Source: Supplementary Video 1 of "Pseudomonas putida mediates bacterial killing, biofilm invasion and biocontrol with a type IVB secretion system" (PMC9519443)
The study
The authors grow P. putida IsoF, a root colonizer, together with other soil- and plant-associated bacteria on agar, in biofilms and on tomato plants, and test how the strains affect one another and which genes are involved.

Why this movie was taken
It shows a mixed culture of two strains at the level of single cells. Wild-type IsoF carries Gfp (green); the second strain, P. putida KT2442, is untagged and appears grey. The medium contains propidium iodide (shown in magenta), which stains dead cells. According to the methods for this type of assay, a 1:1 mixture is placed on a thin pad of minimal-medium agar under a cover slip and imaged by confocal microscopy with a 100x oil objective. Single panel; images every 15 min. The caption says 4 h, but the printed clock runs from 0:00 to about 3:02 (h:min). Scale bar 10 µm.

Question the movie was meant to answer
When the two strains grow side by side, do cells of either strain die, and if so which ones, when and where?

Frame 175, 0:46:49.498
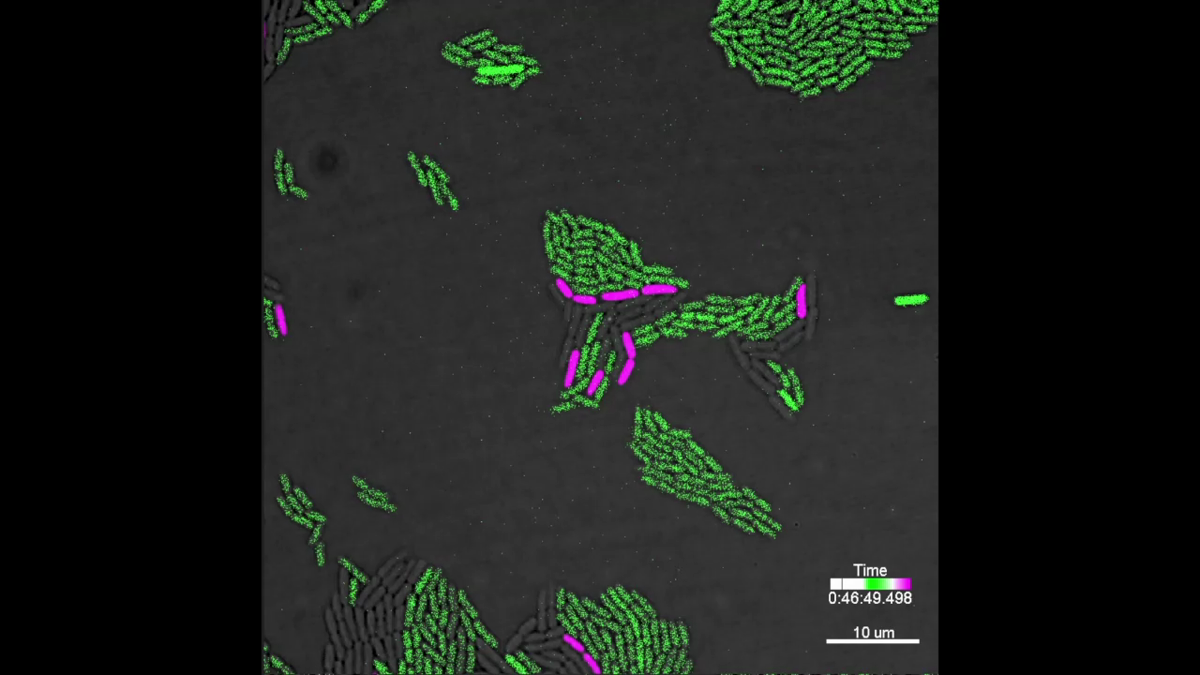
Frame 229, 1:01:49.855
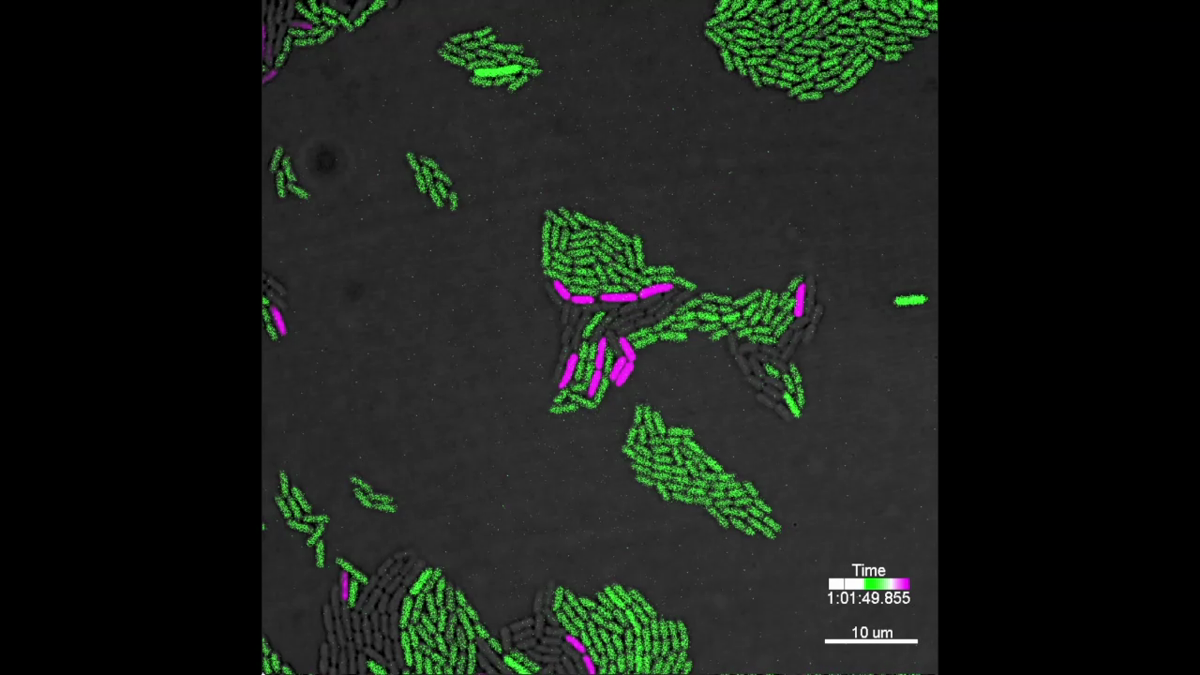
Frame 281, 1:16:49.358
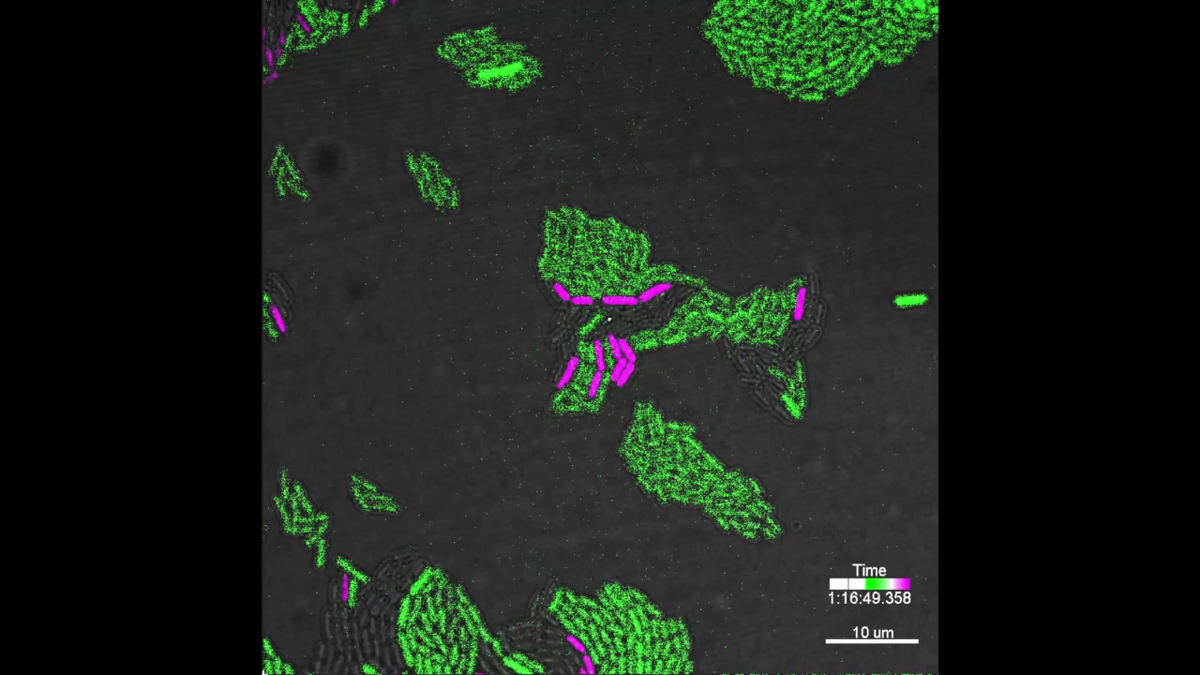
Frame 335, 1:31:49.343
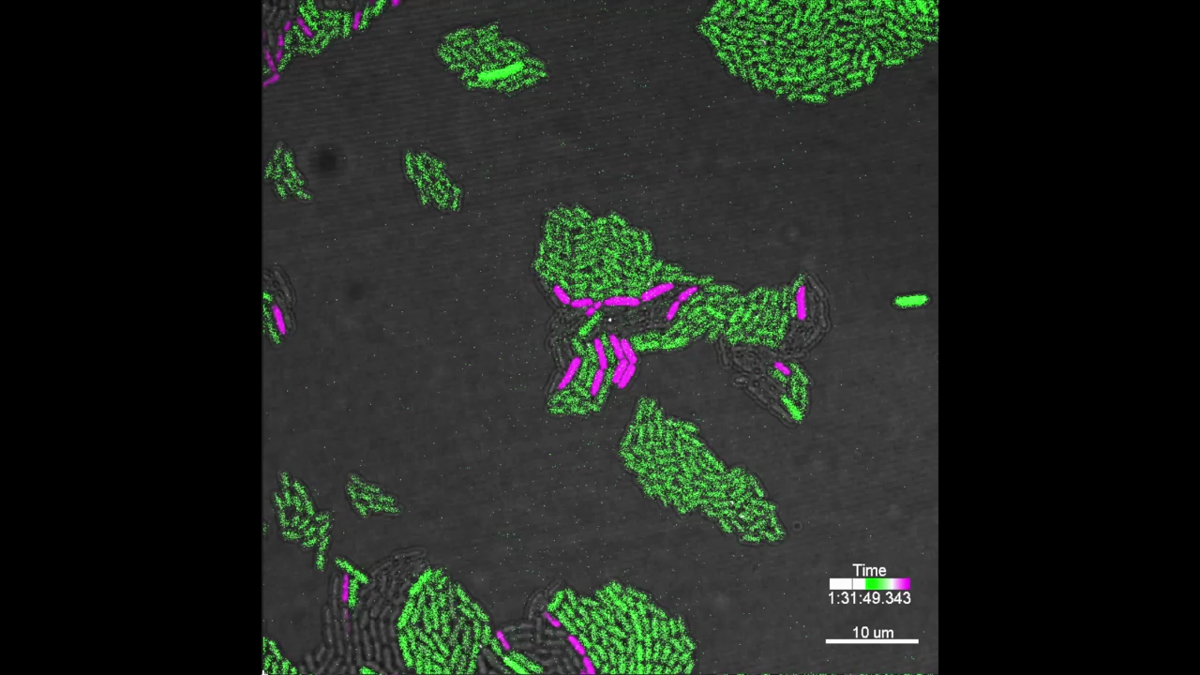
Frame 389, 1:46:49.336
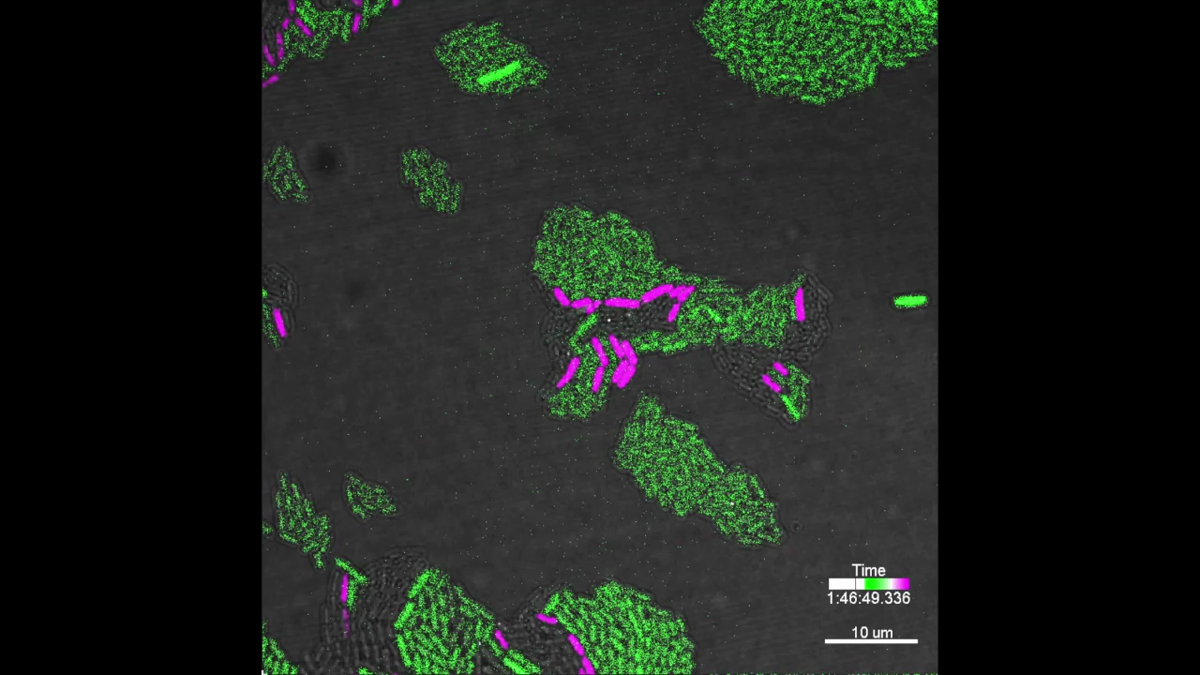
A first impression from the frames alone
IsoF cells facing living KT2442 become a bright, apparently non-dividing rim: possible sublethal retaliation or cost of attack. Seen: from about 0:46-1:16, IsoF rods at several separate KT2442 contacts stay longer and brighter for Gfp while IsoF elsewhere becomes shorter and dimmer. The free rims of the long patch and the top-right patch show no such bright rim, so being at an edge does not explain it. The upper central patch, which faces the row of corpses, also lacks an obvious rim. Inference: growth arrest at live contacts would leave Gfp undiluted by division. KT2442 might inject a growth-blocking but non-permeabilizing effector, or attacking might slow IsoF itself. Propidium iodide would miss such an effect, so 'no IsoF casualty' need not mean 'no IsoF harm'. Known: KT2440, the parent of KT2442, has an antibacterial type VI system. Counter-evidence: two bright, non-dividing rods touch no KT2442, so contact cannot be the only cause.

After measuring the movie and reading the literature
Some killer bacteria stop growing beside live rivals
In one movie, a minority of the killer-strain cells lying against living rivals (7 of 29 contact cells clearly) stopped growing and dividing for about two hours and stayed bright, without taking up the dead-cell dye; such cells were much rarer elsewhere, and the cause is untested.

The tests that could prove cause are missing: there is no KT2442 type VI mutant movie, no IsoF kib mutant movie and no replicate. What follows is an association in one movie of 13 real exposures.

The movie was made to show P. putida IsoF killing KT2442 on contact. The question here is whether killers also suffer. Of 29 IsoF cells touching live KT2442 at 1:02, seven clearly stayed single and stopped growing through 2:17; two more may have, at least seven gave way to short, dim cells, and the others were not followed singly. The seven lie at five sites and none takes up propidium iodide.

The clearest case is one IsoF cell at the lower left, just off a KT2442 group at the start. It divides once, its daughters are wedged among KT2442, and after a little growth neither divides again. Their area grows 1.09-fold between f231 and f587, while free IsoF groups grow 1.6- to 2.3-fold. KT2442 beside them goes on dividing, so starvation or crowding fits poorly.

A census of the whole field agrees late but not early. Bright, long cells make up 2 of 29 live contacts at f231, not significant; 5 of 47 against 7 of 387 elsewhere at f501; and 8 of 42 against 4 of 410 at f543. Cells facing only corpses are like the rest: 1 of 25 and 1 of 33. Cells are clustered, so the p values are generous.

Several measurements go the other way. The typical contact cell is no brighter than an interior cell. Length alone does not separate live contacts from free edges at f501. Some free edges were briefly bright, interior rods can be bright, and two rods without contact were non-growing from the first frame. Contact thus raises the chance of arrest but is neither necessary nor sufficient, and 'bright rim' overstates it.

A non-lysing KT2442 weapon is the simplest cause. Its parent has three type VI systems with predicted nucleases and Tke5, which depolarises without large membrane damage. The main rival is selection: IsoF cells that are sick or silent fail to kill and so remain beside living KT2442. The wedge pair argues against this without excluding it.

The paper expected IsoF to be sensitive and proposed a first strike. Its figure of this field stops at 45 min, its monolayer counts use propidium iodide, and its other KT2442 tests are macrocolonies, so the effect would go unseen. A one-cell-wide line of inhibited, intact target cells is known for E. coli CDI. New here is only that some cells of the winning killer show it.

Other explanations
1. Reverse selection: IsoF cells that are arrested or not firing for their own reasons do not kill, so they stay beside living KT2442, while healthy killers make corpses and leave this class. For: the lower-left side faced living KT2442 for about 3 h with no corpse; spontaneous arrest exists. Against: only two clear no-contact arrests, both from f1; most tracked rods grew first; wedge daughter 2 has a corpse beside it and is still arrested. This also affects the census, since corpse-facing cells are a selected class. 0.25.
2. Cost of attack or self-intoxication. For: the authors suspect a defective kib machine impairs viability. Against: corpse-facing cells, likely recent killers, show 0/14, 1/25 and 1/33 bright long cells. 0.1.
3. Mechanical, nutrient or oxygen effect at crowded borders. Against: wedge daughter 1 has one free side; neighbouring KT2442 divides. 0.1.
4. Imaging artefact. Against: lengths are flat, and bright and dim rods lie side by side in one exposure; saturated pixels 1-3%. 0.05.
5. Unrelated heterogeneity with chance placement. For: bright interior rods, two spontaneous arrests. Against: enrichment at f501 and f543, though cells are clustered. 0.1.

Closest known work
Nearest, opened by passages: PMC6839403, E. coli CDI on agarose pads: a single-cell-wide boundary of growth-inhibited, membrane-intact target cells. Same: one-cell-wide, non-lysing growth inhibition at a contact line. Differs: known CDI inhibitor and passive target; here the affected strain is the winning killer and no weapon is identified. What is left as new: a minority of front-line T4BSS killer cells arrest beside the losing strain.
PMC3325213 (opened by passages): T6SS-delivered Tse2 causes quiescence, not death. Differs: P. aeruginosa, population counts.
PMC12909789 (opened by passages): KT2440 Tke5 depolarises without large membrane damage; a candidate only.
PMC5363822 (opened by passages): KT2440 T6SSs and predicted effectors; no IsoF in the passages read.
PMC6759196 (abstract only): T4SS duelling of Stenotrophomonas and Xanthomonas by time-lapse, described as killing.
PMC6889166 (abstract only): Ssp6 inhibits growth by depolarisation.

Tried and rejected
Whole-field rim brightness by automatic classes was weak (KT2442-facing/free 0.98 early, 1.21-1.22 at f391-f447) and the KT2442 mask took in halos around free groups later, so it was not used. Bright-object search showed brightness alone is not specific: pixels near KT2442 were 10% of IsoF area and 20-25% of bright pixels. Cell counting failed at f1 because touching cells merged, and a first census failed at f231 for the same reason; the ridge-based census in checks replaced it, still with some merged cells, and two left-edge debris zones masked by hand. The printed clock was counted as a free-edge object in a check and removed in a check, except at f231 where the free-edge count did not change in N (103 of 104). 'Founders arrested before contact' was rejected for the wedge, lower-left a, pocket and tip rods, which grew or divided first. 'All live contacts arrest' was rejected.

